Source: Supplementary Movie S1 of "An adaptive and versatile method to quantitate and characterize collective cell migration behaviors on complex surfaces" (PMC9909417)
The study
The authors place spheroids of the human breast cancer line MDA-MB-231 on glass or on collagen-coated electrospun dextran vinyl sulfone fiber mats (random or aligned, fibers 1-2 µm wide), film them live, and track nuclei to measure cell movement.

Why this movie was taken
It shows the assay on a random fiber mat. Spheroids were grown for 6 days from 1,000 cells, stained with Hoechst, and left about 2 h to settle before imaging. Left panel: phase contrast, with fibers visible as thin lines. Right panel: apparently the same field in Hoechst fluorescence (nuclei, white); the spheroid body is saturated. One frame every 30 min for 24 h; the printed clock runs from 02:00 to 26:00 (read as h:min). Scale bar 200 µm. Untreated cells.

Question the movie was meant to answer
How do the spheroid and its cells behave over time on a surface of randomly oriented fibers?

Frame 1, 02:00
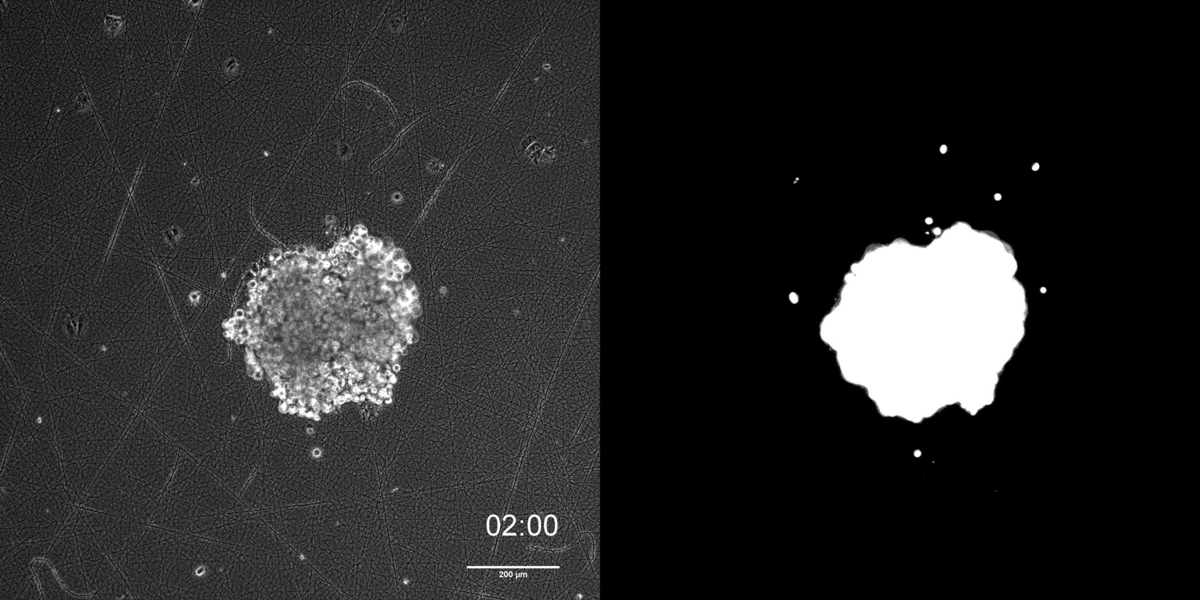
The system is a ball of MDA-MB-231 cells, an invasive, mesenchymal-like breast cancer line, resting on a mat of collagen-coated fibers. In other work these cells lack E-cadherin, so their aggregates hold together loosely, through weaker contacts and matrix, and can shed cells readily. Collagen should engage their integrins, probably including α2β1, letting actin protrusions grip a fiber and actomyosin pull the cell along it. Thin fibers usually confine adhesions and steer cells along their length. Because these fibers run in many directions, the experiment asks whether the cells' pull on the mat outcompetes their hold on each other, and whether they leave evenly around the ball or along locally favourable tracks.

At 2 h the spheroid is still compact, about 400 µm across, and has barely begun to interact visibly with the mat. Its rim cells are round and phase-bright, the look of cells not yet spread, and no clear elongated cells or streams reach out along the fibers. The lobed outline probably reflects loose packing. Only a handful of Hoechst-positive nuclei lie apart; these cells may have been shed during transfer rather than migrated. Hoechst saturates over the body, so nuclear movement can be followed only once cells leave it.

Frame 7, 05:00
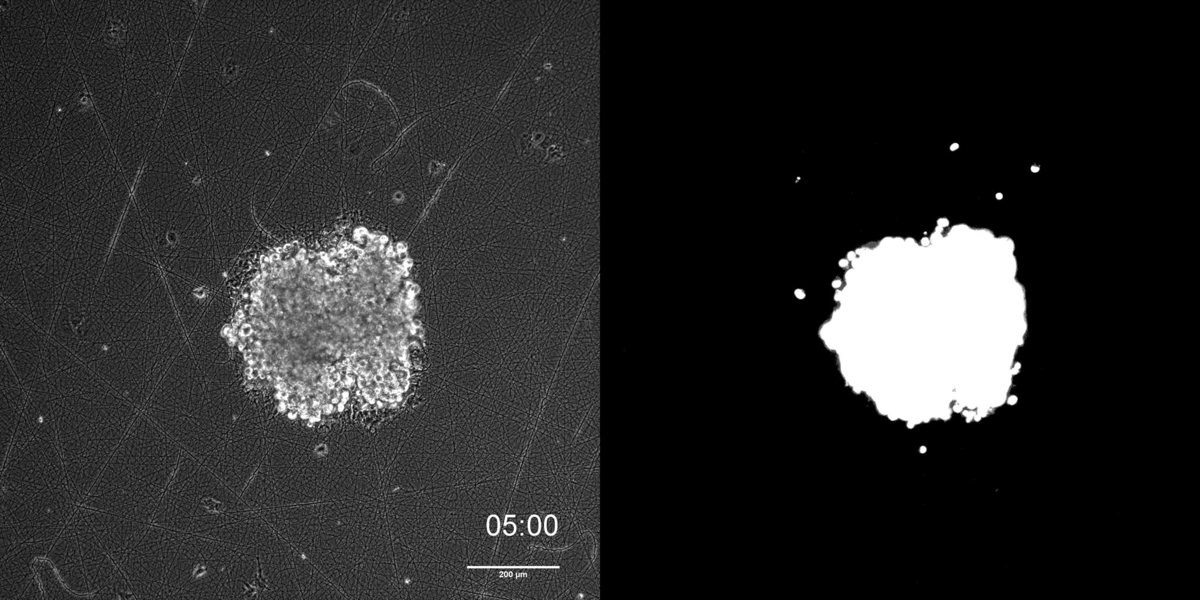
Rim cells have begun to attach and spread onto the mat, so the spheroid is moving from resting on the fibers to gripping them. A low, dark, textured fringe now extends a few tens of micrometres past much of the bright rim, as expected when round cells flatten and lose their phase halo. Integrin binding to collagen probably lets actin push protrusions along nearby fibers, with adhesions holding while actomyosin pulls the cell body after them.

Individual Hoechst-stained nuclei separate from the saturated mass within the first hour, at the upper left and lower edge, and more appear later along the lower right. Most stay beside the rim, so this is early dissemination, with the fringe reaching beyond the nuclei in places. The uneven start could reflect local fiber contact or looser packing. The main body barely widens, so most cells still hold together. Most of the already isolated cells shift only slightly, which fits shedding during transfer better than rapid escape.

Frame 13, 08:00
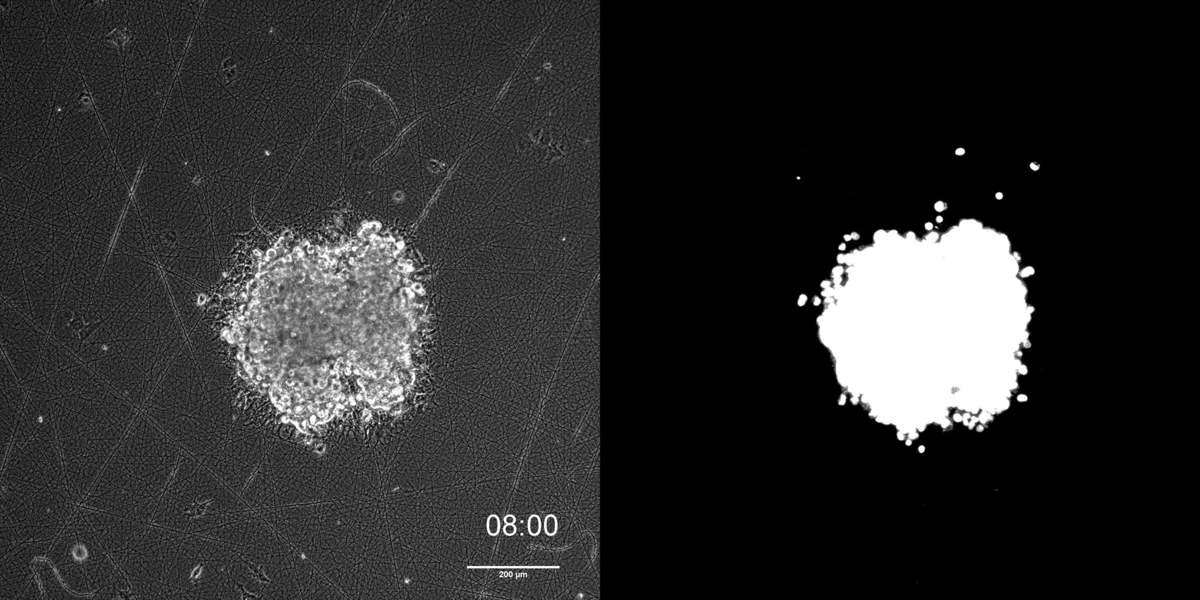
Dissemination is spreading from a few starting sites to most of the rim, and cell bodies are now following the protrusions. The dark fringe has become a spiky, roughly radial border that includes the right and lower-left sides. Hoechst-positive nuclei separate first at the upper left, where gaps open between them, then at the lower left, and from about 07:00 along the right. This order suggests the earlier unevenness was largely a difference in when cells gained grip, not a few exclusive tracks.

Most lead nuclei travel only about 25-30 µm in 3 h, and one at the left nearly 50 µm: slow net movement that fits cells still tethered to neighbours or repeatedly changing fibers. That left-hand nucleus moves out beside an almost stationary isolated cell and then slows, while cells at the lower edge close in on another. Contact or shared fibers could explain this, but so could chance.

The saturated core stays in one piece, and its footprint grows by about 7% rather than shrinking. Outer cells are therefore peeling away while the aggregate itself begins to spread, probably because traction exceeds cohesion only at the edge.

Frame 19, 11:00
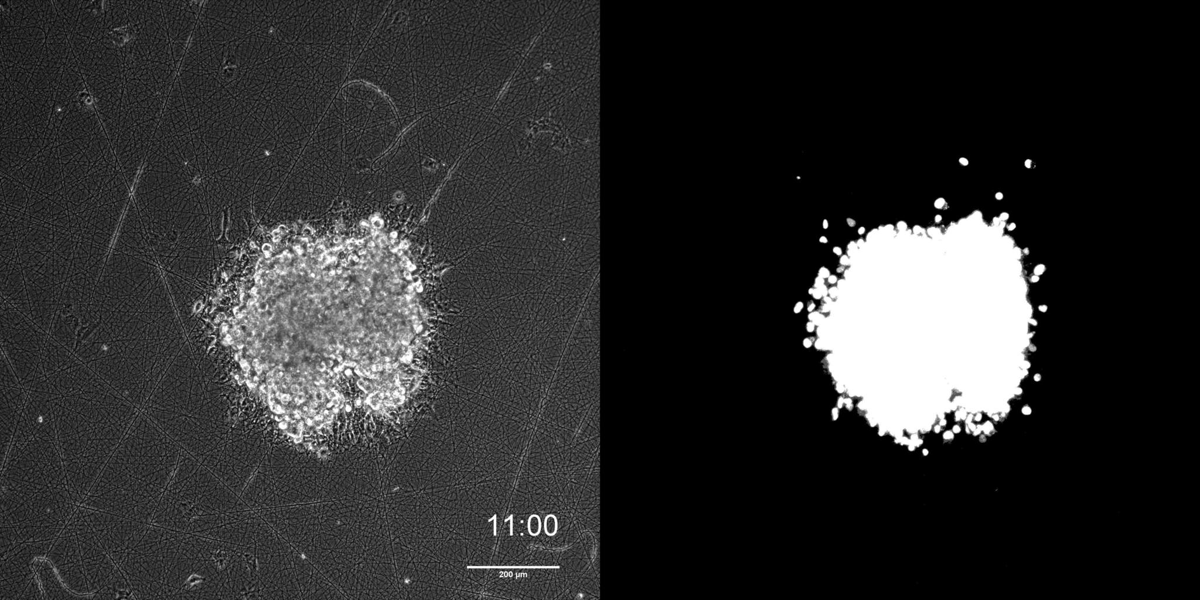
The spheroid's outer layer is loosening into spread, elongated cells around much of its edge, while the core still holds together and broadens slightly, its footprint gaining roughly 7%. On the left flank, gaps open between Hoechst-stained nuclei that were packed at 08:00, and on the right several more nuclei clear the rim, behind longer protrusions. Separation here means neighbours are pulled apart by traction, rather than the edge advancing as a tight sheet.

Movement is intermittent. At the upper left, a lead nucleus ends about 50 µm farther out, with much of the advance between 09:30 and 10:00, then nearly stalls; lead nuclei on the right gain only 20-30 µm. Stick-slip release of a rear adhesion, or a pause at a fiber crossing, could explain this. The long upper-left cells point obliquely to the rim, which hints at fiber guidance, though no fiber is clearly resolved beneath them.

In the lower cleft, spread cells now fill the space and nuclei thin out, so cells are probably leaving the lobes' inner faces too.

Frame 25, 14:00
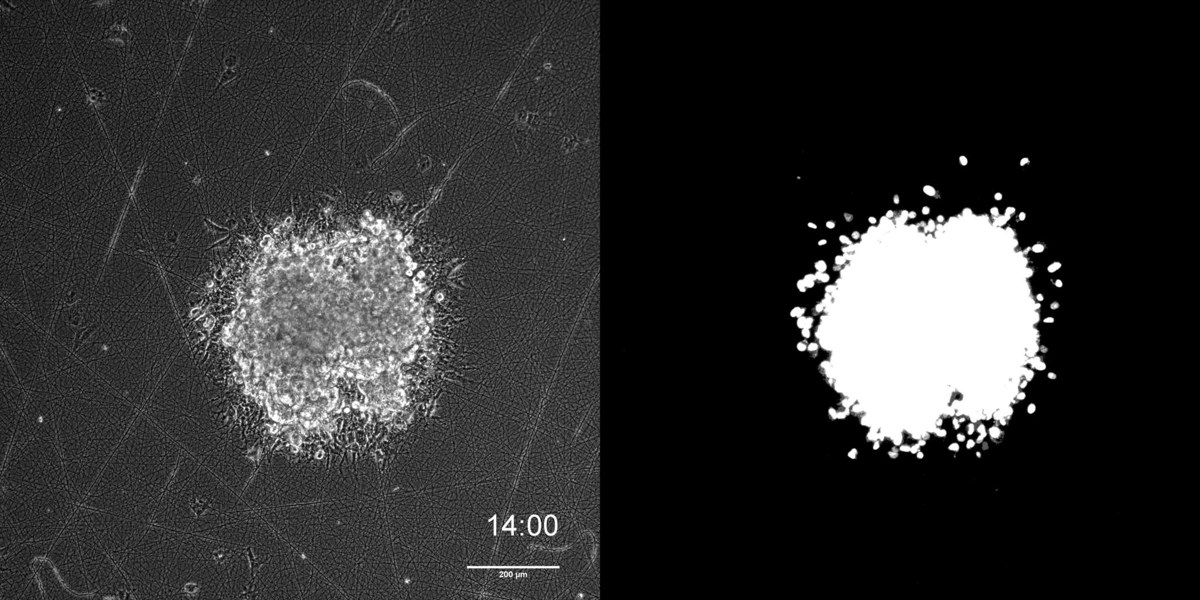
Dissemination continues as a broad loosening of the outer layer, but the most active flank has changed. On the left, where cells left early, the outermost Hoechst-stained nuclei hold almost the same line; on the right, a lead nucleus advances about 35 µm, and one that started behind it gains about 50 µm. Left-side cells may be pausing at fiber crossings or held by neighbours.

Individual movement is weakly directional. At the upper left, the lead nucleus moves outward until about 13:00, then swings back toward the spheroid by roughly 30 µm as its elongated cell turns from steep to oblique. Meanwhile a second nucleus leaves the rim behind it and moves about 45 µm outward by 14:00. The first cell is probably repolarizing onto another fiber, which argues against one lasting track. At the lower left, a nucleus appears clear of the rim by 12:00 and then barely moves, suggesting a quick release, or a loose cell settling. Above the spheroid, one nucleus moves about 30 µm, mostly after 13:00.

Nuclei spread farther apart in the lower cleft, yet the saturated core still grows by about 5%. Cohesion retains most cells in view, and the aggregate is probably flattening onto the mat as its edge disperses.

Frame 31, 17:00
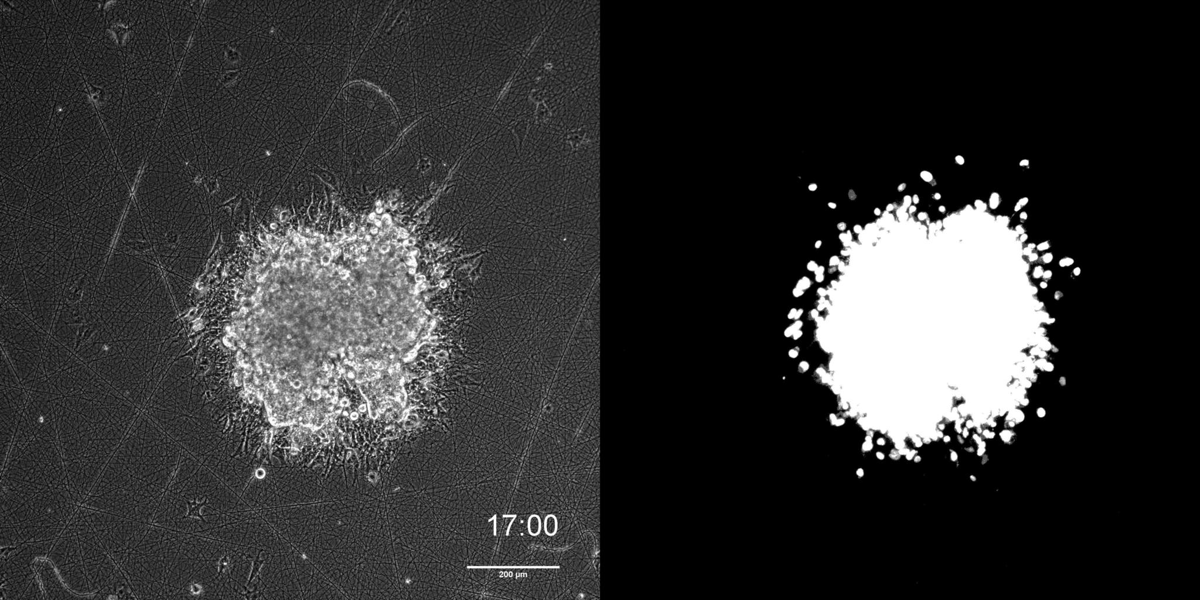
Some cells have now gone from loosening at the rim to breaking clear of it. The strongest example is the upper-left flank, where three Hoechst-stained nuclei move away from the spheroid by roughly 50-90 µm. The new leader is the cell that was following at 14:00: it advances fairly steadily past the earlier front cell, which pauses and then moves out again. Those two step outward together between 16:00 and 16:30, by about 25-35 µm. The shared step could come from linked cells, common fibers or release of rear adhesions, or be coincidence. Having fewer neighbours probably lets traction become displacement.

Elsewhere escape is slower: two lead nuclei on the right gain about 30 and 50 µm, one above the spheroid about 30 µm, and most of the outer left group only about 10 µm.

The lower-left nucleus that had been nearly still resumes moving, about 45 µm outward, inside a spread cell. Between 16:30 and 17:00 that cell rounds into a sharp, phase-bright sphere about 22 µm across. Such sudden rounding of an attached cell suits mitotic entry, though loss of adhesion is possible and Hoechst shows no division. Another round cell, less sharply outlined, is released below and may have drifted. The core still retains most cells.

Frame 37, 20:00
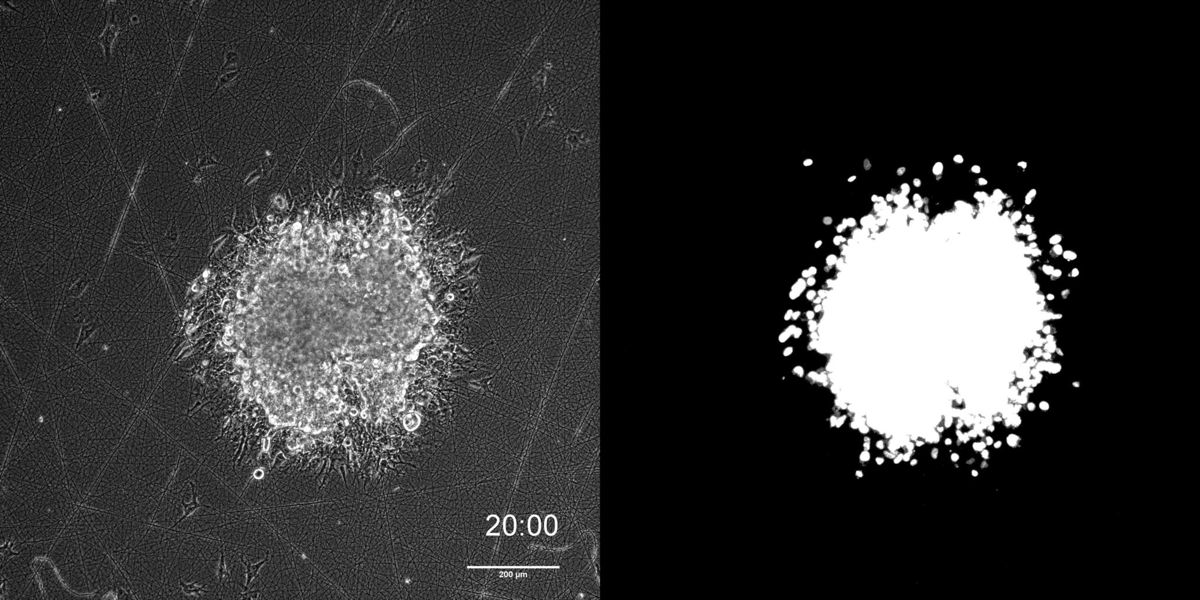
The upper edge is now the main exit, and cells that left together are beginning to travel as individuals. The three Hoechst-stained nuclei that broke away at the upper left keep moving, by roughly 50-75 µm and fairly steadily rather than in a jump, but their paths diverge. This weakens the suggestion of lasting linkage; different fibers could now be steering them. Behind them, several nuclei above the spheroid advance about 30-60 µm, while two already farther out hardly move, so escape does not guarantee continued migration.

On the right, one lower nucleus gains about 30 µm while the upper leader stalls; the left group barely advances. The lower-left cell stays sharply round and nearly still for 3 h, with a compact, irregular Hoechst signal. Mitosis usually takes less than an hour (PMC10620154), so this is either a prolonged mitosis or a cell that has lost its grip; the movie does not yet separate them. Its lower-right counterpart loses its round look without travelling, probably because it has spread.

Large phase-bright ring-like cells appear at the upper and lower-right rim, the latter abruptly by 19:00 and about 40 µm across. They could be ballooning under stress, dying, or oversized cells rounding for division. The core still broadens slowly, by about 4-7%.

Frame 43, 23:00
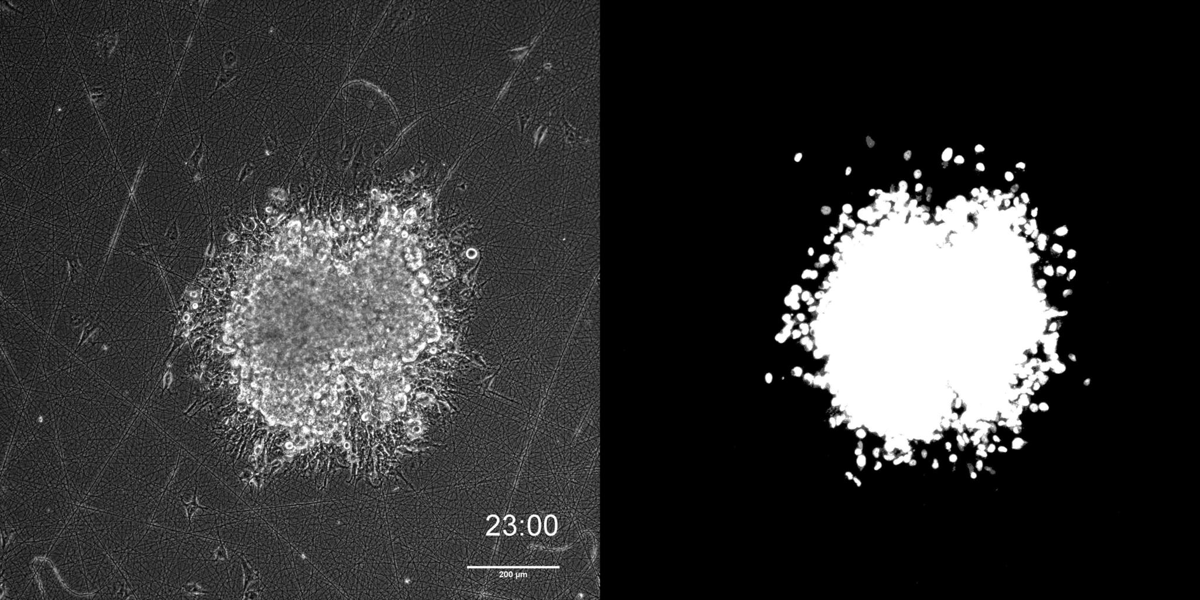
Migration goes on as individual excursions rather than a shared outward front. Above the spheroid, several Hoechst-stained nuclei advance about 35-50 µm, including the dim former neighbour of the upper-left leader. That leader slows to about 25 µm, and the right flank mostly stalls. On the left, one nucleus waits until about 21:30, then travels some 60 µm, sliding down the flank as much as outward, beside an elongated cell. Fiber steering could explain this sideways path.

The lower-left round cell divides. At 20:30 it stretches and its Hoechst signal splits into two separate spots, at 21:00 two small round bodies sit side by side, and by 21:30 both have flattened around their own nuclei. It had been round since 17:00, so mitosis was long. Bright illumination prolongs mitosis in other human cells (PMC10620154), so the imaging or the dye could have slowed it, but the movie cannot show this. By 23:00 a bright round cell has appeared on the right flank, perhaps entering mitosis too or detaching. The large lower-right ring shrinks after 22:00.

Small gaps widen in the saturated signal just inside the upper edge, suggesting local thinning behind the departing cells, while the core as a whole still broadens slightly.

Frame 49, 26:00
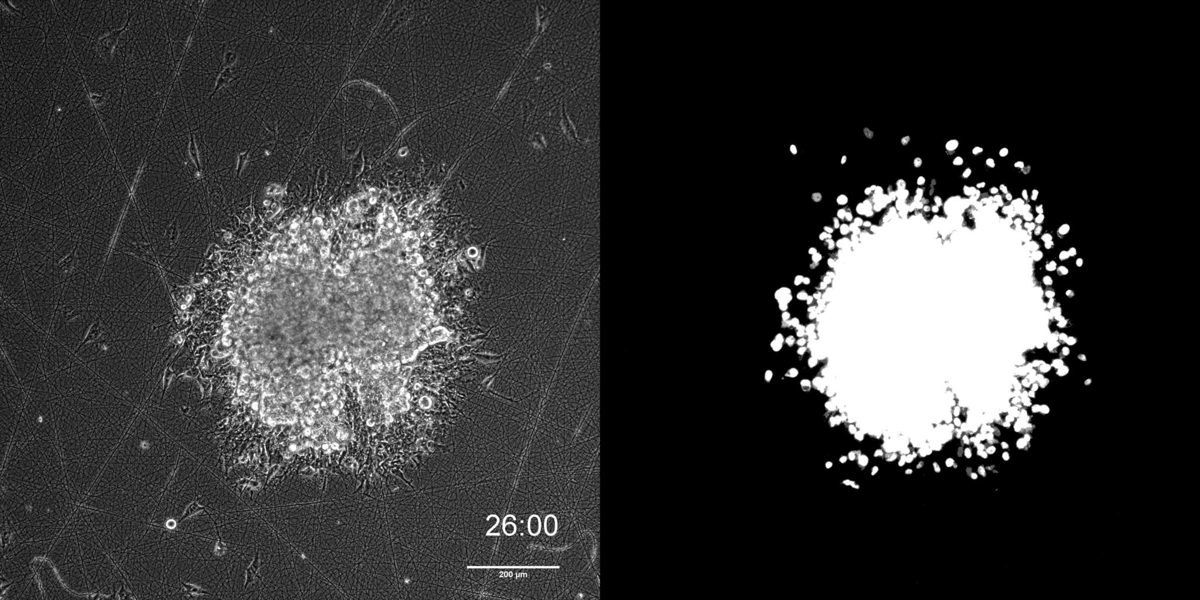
By 26 h the spheroid is a cohesive but broadened core feeding a loose halo of individually moving cells. The mat permits escape without pulling the aggregate apart: the dense Hoechst mass covers roughly a third more area than at 02:00, though it hardly grows in these last 3 h. Several upper nuclei lie about 110-180 µm beyond its rim, and the upper-left leader about 220 µm. Most of these still move outward slowly, about 20-35 µm in 3 h, though one gains about 50 µm. Freedom from neighbours evidently does not sustain high speed, perhaps because fiber crossings or adhesion turnover limit it.

At the lower left, nuclei fan out sideways along the edge, whereas several on the left flank cluster until their signals merge by 24:30. Local fiber layout or contact between cells could explain either; neither fits a uniform radial push.

The right-flank cell is still round after 3 h, with a small, irregular Hoechst signal. The lower-left cell stayed round at least as long before dividing, so prolonged mitosis remains possible here, as do detachment and dying. The lower-left daughters stay side by side and almost stationary, so division has not yet sent them apart. The swollen upper ring-like cell persists, consistent with stress, while the large lower-right one fades.

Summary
The system is an MDA-MB-231 aggregate in which cell-cell and matrix cohesion compete with traction on collagen-coated fibers, probably through integrins and actomyosin. At 02:00 rounded, phase-bright rim cells have barely engaged the mat. By 05:00 they spread and the first Hoechst-stained nuclei separate from the mass; by 08:00 protrusions ring most of the spheroid. Between 08:00 and 14:00 the outer layer loosens into elongated cells, with gaps opening between nuclei, first on the left flank and then on the right. From 14:00 to 17:00 three upper-left cells break clear, then diverge by 20:00. Thereafter the upper edge leads and movement becomes individual, alternating between advances and stalls. A cell released at the lower left rounds at 17:00 and divides at about 20:30. By 26:00 a halo surrounds the spheroid, its farthest upper nuclei about 110-220 µm beyond the dense rim. The core stays whole but broadens throughout, its dense Hoechst area rising by roughly a third, so the aggregate spreads as a body while traction overcomes cohesion only at the periphery.

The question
On randomly oriented fibers, the spheroid attaches, widens, loosens at its edge and releases cells in nearly all directions, without dispersing. Cells escape unevenly in time and place, and their paths vary: some advance, some stall, some turn back or slide sideways. The movie answers partly. Comparing 02:00, 08:00, 14:00 and 26:00 shows the spreading clearly; 17:00 and 20:00 show breakaway and divergence. The outline stays nearly round (about 1.1 to 1), whereas in the companion movie on visibly aligned fibers it lengthens along them to about 2.2 to 1, so fiber layout probably shapes where cells go. Steering of single cells here is not established, since few can be matched to a resolved fiber. Saturated Hoechst hides movement inside the core, and one spheroid cannot show what is typical.

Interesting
First, the core's footprint grows while it sheds cells: the Hoechst mass by about 30-50%, depending on where its edge is drawn, and the phase-bright body by more. Flattening onto the mat, division, or loosened cells still overlapping at the edge could each contribute. I am confident of the growth, unsure of the cause. Confocal height measurements, unsaturated nuclear counts and EdU labelling would separate these.

Second, many cells far from the spheroid show no Hoechst signal at the matching positions. Some are already flat at 02:00, before rim cells had spread, so at least these did not migrate out during the movie. They may be unstained cells from another source, or too dim for a display whose background is clipped to black; nuclear tracking would miss them. I am confident of the mismatch. Restaining at the endpoint and imaging a spheroid-free mat would test it.

Third, the lower-left cell stays round for about 3.5 h before dividing, against less than an hour for a usual mitosis (PMC10620154), and a right-flank cell is still round after 3 h. Large ring-like cells also appear at the rim by 19:00. Illumination or Hoechst could be slowing mitosis and stressing cells; confidence in that cause is low. Unstained or unilluminated controls, a chromatin reporter, and annexin V with propidium iodide would test this.

